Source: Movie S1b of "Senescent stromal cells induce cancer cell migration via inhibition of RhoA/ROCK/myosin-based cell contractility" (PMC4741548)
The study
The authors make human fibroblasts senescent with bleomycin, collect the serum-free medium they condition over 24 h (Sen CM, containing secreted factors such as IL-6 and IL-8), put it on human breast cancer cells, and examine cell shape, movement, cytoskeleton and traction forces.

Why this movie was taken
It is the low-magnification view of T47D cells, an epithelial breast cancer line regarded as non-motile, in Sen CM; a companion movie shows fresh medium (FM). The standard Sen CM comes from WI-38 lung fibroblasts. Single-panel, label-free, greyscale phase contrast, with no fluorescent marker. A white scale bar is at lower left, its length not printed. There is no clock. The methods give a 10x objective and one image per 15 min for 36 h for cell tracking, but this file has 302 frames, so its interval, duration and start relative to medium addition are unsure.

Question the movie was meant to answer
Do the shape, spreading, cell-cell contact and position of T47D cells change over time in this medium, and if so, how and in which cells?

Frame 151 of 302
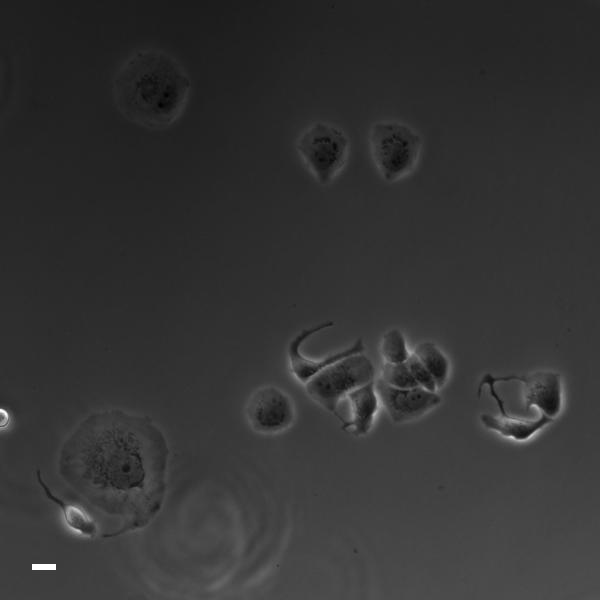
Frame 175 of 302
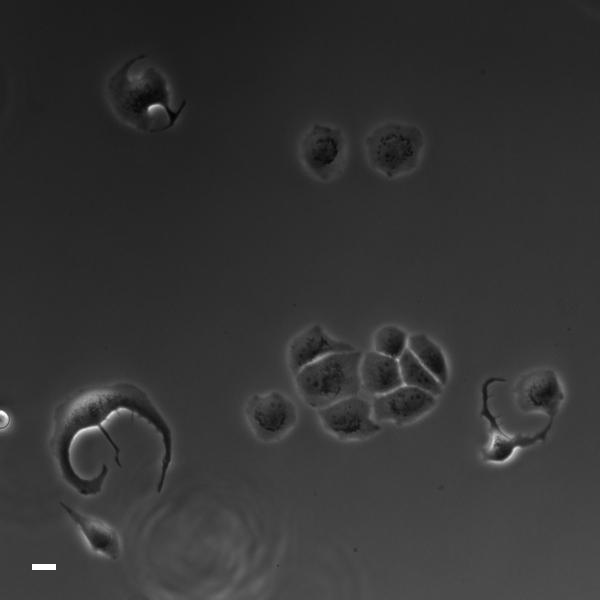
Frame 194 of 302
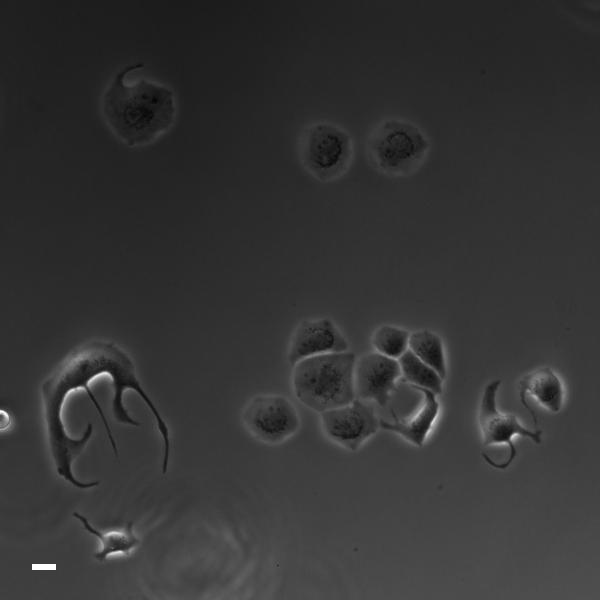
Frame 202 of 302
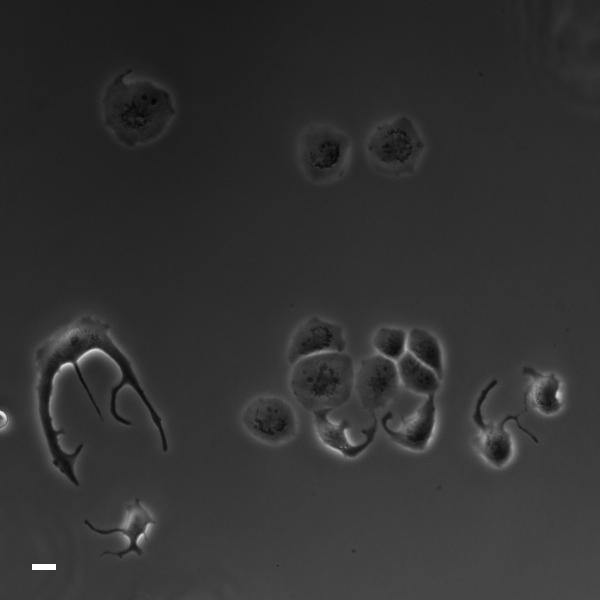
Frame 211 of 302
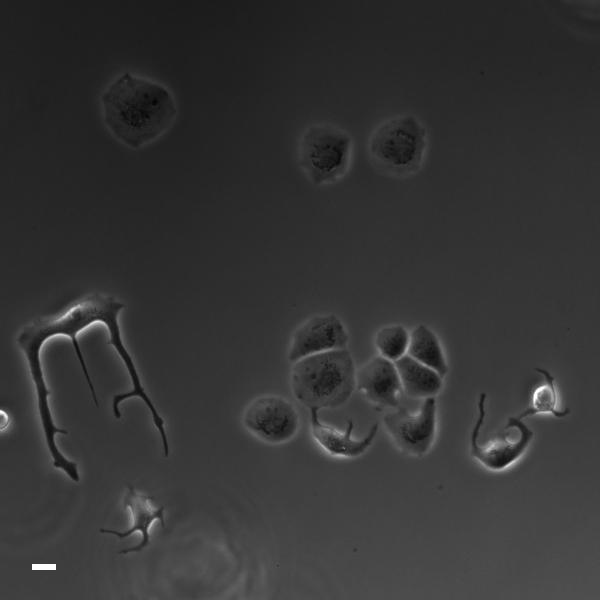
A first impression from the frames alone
After a long spreading phase, cells enter an unsynchronised cycle of lamella collapse and refilling. Seen: almost all cells spread until about frame 115. Sustained hollowing then appears in the island (117), far-right pair (127), large cell (139, 163) and upper-left cell (164), often followed by refilling. The upper-left cell runs several rounds alone. The earlier notes report no hollowing in the fresh-medium companion. Inference: the secreted factors may need time to change adhesion or Rho/Rac balance, placing cells in an excitable state. Medium depletion or density differences remain possible.

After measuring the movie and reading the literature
Cancer cells open holes, then often refill
In one movie of breast cancer cells in medium from senescent fibroblasts, flat cells suddenly hollow out into curved arms, and most of the openings followed later refilled, though two cells ended up staying elongated.

What could not be tested comes first. This movie carries no Rho, myosin, actin or adhesion signal, its frame interval and time of medium addition are unknown, and no matched fresh-medium field exists. Cause, delay and mechanism therefore remain open.

What is seen is real. Of eight cells followed while spread, six opened after frame 115: a bright gap appeared in or at the edge of the thin lamella and widened, leaving curved arms. Of nine such openings, seven refilled to a flat or nearly flat cell. The upper-left cell opened at 164-165, refilled by about 205, opened again at 221-224 and refilled by about 266. The large cell and left far-right cell opened, refilled, opened again and stayed elongated. Two spread cells did not visibly open. These are hand-picked cells in one field.

The first description needs narrowing. Hollows also occur before 115, in the far-right, large and upper-pair cells. The upper pair is neither late nor exempt. Two complete late bouts were seen in one cell only, so no cycle or period is shown.

The brightness index supports opening and refilling in two cells, but it missed one hole, drifted upward in a cell that stayed flat, and did not return to its first baseline in the upper-left cell. The refilling count rests on images.

Controls are suggestive. No opening was seen in two fresh-medium movies, with few well-spread cells and different brightness. The one other senescent-medium movie that starts with a flat cell opens at about 10 h and does not refill. Early spreading also occurs in fresh medium, so it need not mean a delayed response.

The paper reports the abrupt change as a switch to an elongated, moving state and links it to reduced RhoA. It reports return after a Rho activator. I found no spontaneous refilling or reopening there, but Figures 2, 3, 4 and 6 were not viewed and one stretch of Results was only word-searched.

The nearest outside result that I opened is endothelial cells with inhibited RhoA, which show cycles of tunnel opening and closure in thin regions, modelled as dewetting. Here three of seven resolved starts look like enclosed spots, one is an edge notch and three are ambiguous, so the resemblance is a lead. A bistable Rho/Rac switch fits equally and is untested.

What is left as new is modest: in the paper's own movie the shape switch is often reversible without added drug. I rate it a new case of a known kind.

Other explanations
1. Only the one-way published switch, with different delays (about 20%). For: S1c; the final state of the large and far-right cells. Against: 7 of 9 openings refill.
2. Late onset because the factors need time (about 25% for the timing). For: late openings cluster at 117-164 in 5 of 6 cells; Fig 1d-e gives about 10 h. Against: hollows or arcs at 18-110 in at least 4 cells; the right upper-pair cell's late opening is at 252; an FM cell also spreads early (index 1129 to 0), so early spreading may be recovery from handling; time zero unknown.
3. Rho/Rac excitable or bistable dynamics (about 25%, compatible with the main reading). No readout, no hysteresis test.
4. Dewetting-like hole opening (about 25%; compatible). Of 7 openings viewed frame by frame, 3 begin as an apparently enclosed spot (large 137, upper-left 220-221, far-right 144; the first lies at a neighbour's edge), 1 as a clear edge notch (large 162), and 3 are ambiguous (upper-left 164, far-right 126, right upper-pair 252). The two island starts were not resolved.
5. Medium depletion, serum-free stress or light (about 15%). FM stays flat, but few cells and unmatched density.
6. Neighbour pulling: possible at the large cell's first hole; not at the isolated upper-left cell.
7. Image artefact: excluded by cell-local change continuous over many frames.

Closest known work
Nearest opened: PMC4741548 (source): same cells, medium and sudden opening; left as new is spontaneous refilling and reopening in its own movie.
PMC10959525 (opened in passages): RhoA inhibition by ExoC3 in spread endothelial cells gives tunnels at the thin periphery with 'cycles of tunnel opening and closure', modelled as cellular dewetting. Same: openings in thin spread cells that close again. Differs: endothelial cells, direct Rho inhibition, shown membrane tunnels, frames 15-23 s apart; here secreted factors, epithelial cancer cells, often open rims and long arms, and no proof of tunnels.
PMC4802415 (opened in passages): Rac1-RhoA-PAK bistable switches of shape and migration in MDA-MB-231; no hollowing or repeated opening in the passages read.
PMC5490010 and PMC7380942: abstracts only; not used as evidence.

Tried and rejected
Area/solidity segmentation failed because lamellae are nearly background and halos merge. The phase-bright index replaced it; it finds rounding and clear openings in isolated cells but misses the large cell's first hole, rises without hollowing in the left upper-pair box, and mixes cells in crowded boxes. FM images have a different brightness, so the same threshold may be stricter there; FM absence also rests on 16 of 191 sampled frames by eye. In FM two small index rises occurred (96 near frame 73, a small cell arriving; 45 near 109), neither a visible hollow. Matching the single-cell movies to the wide fields gave no convincing match, so no frame interval. My earlier statement that compact neighbours do not open while spread ones do is withdrawn: two spread cells did not open. Searches found no report of refilling in T47D, in open-access titles and abstracts only.

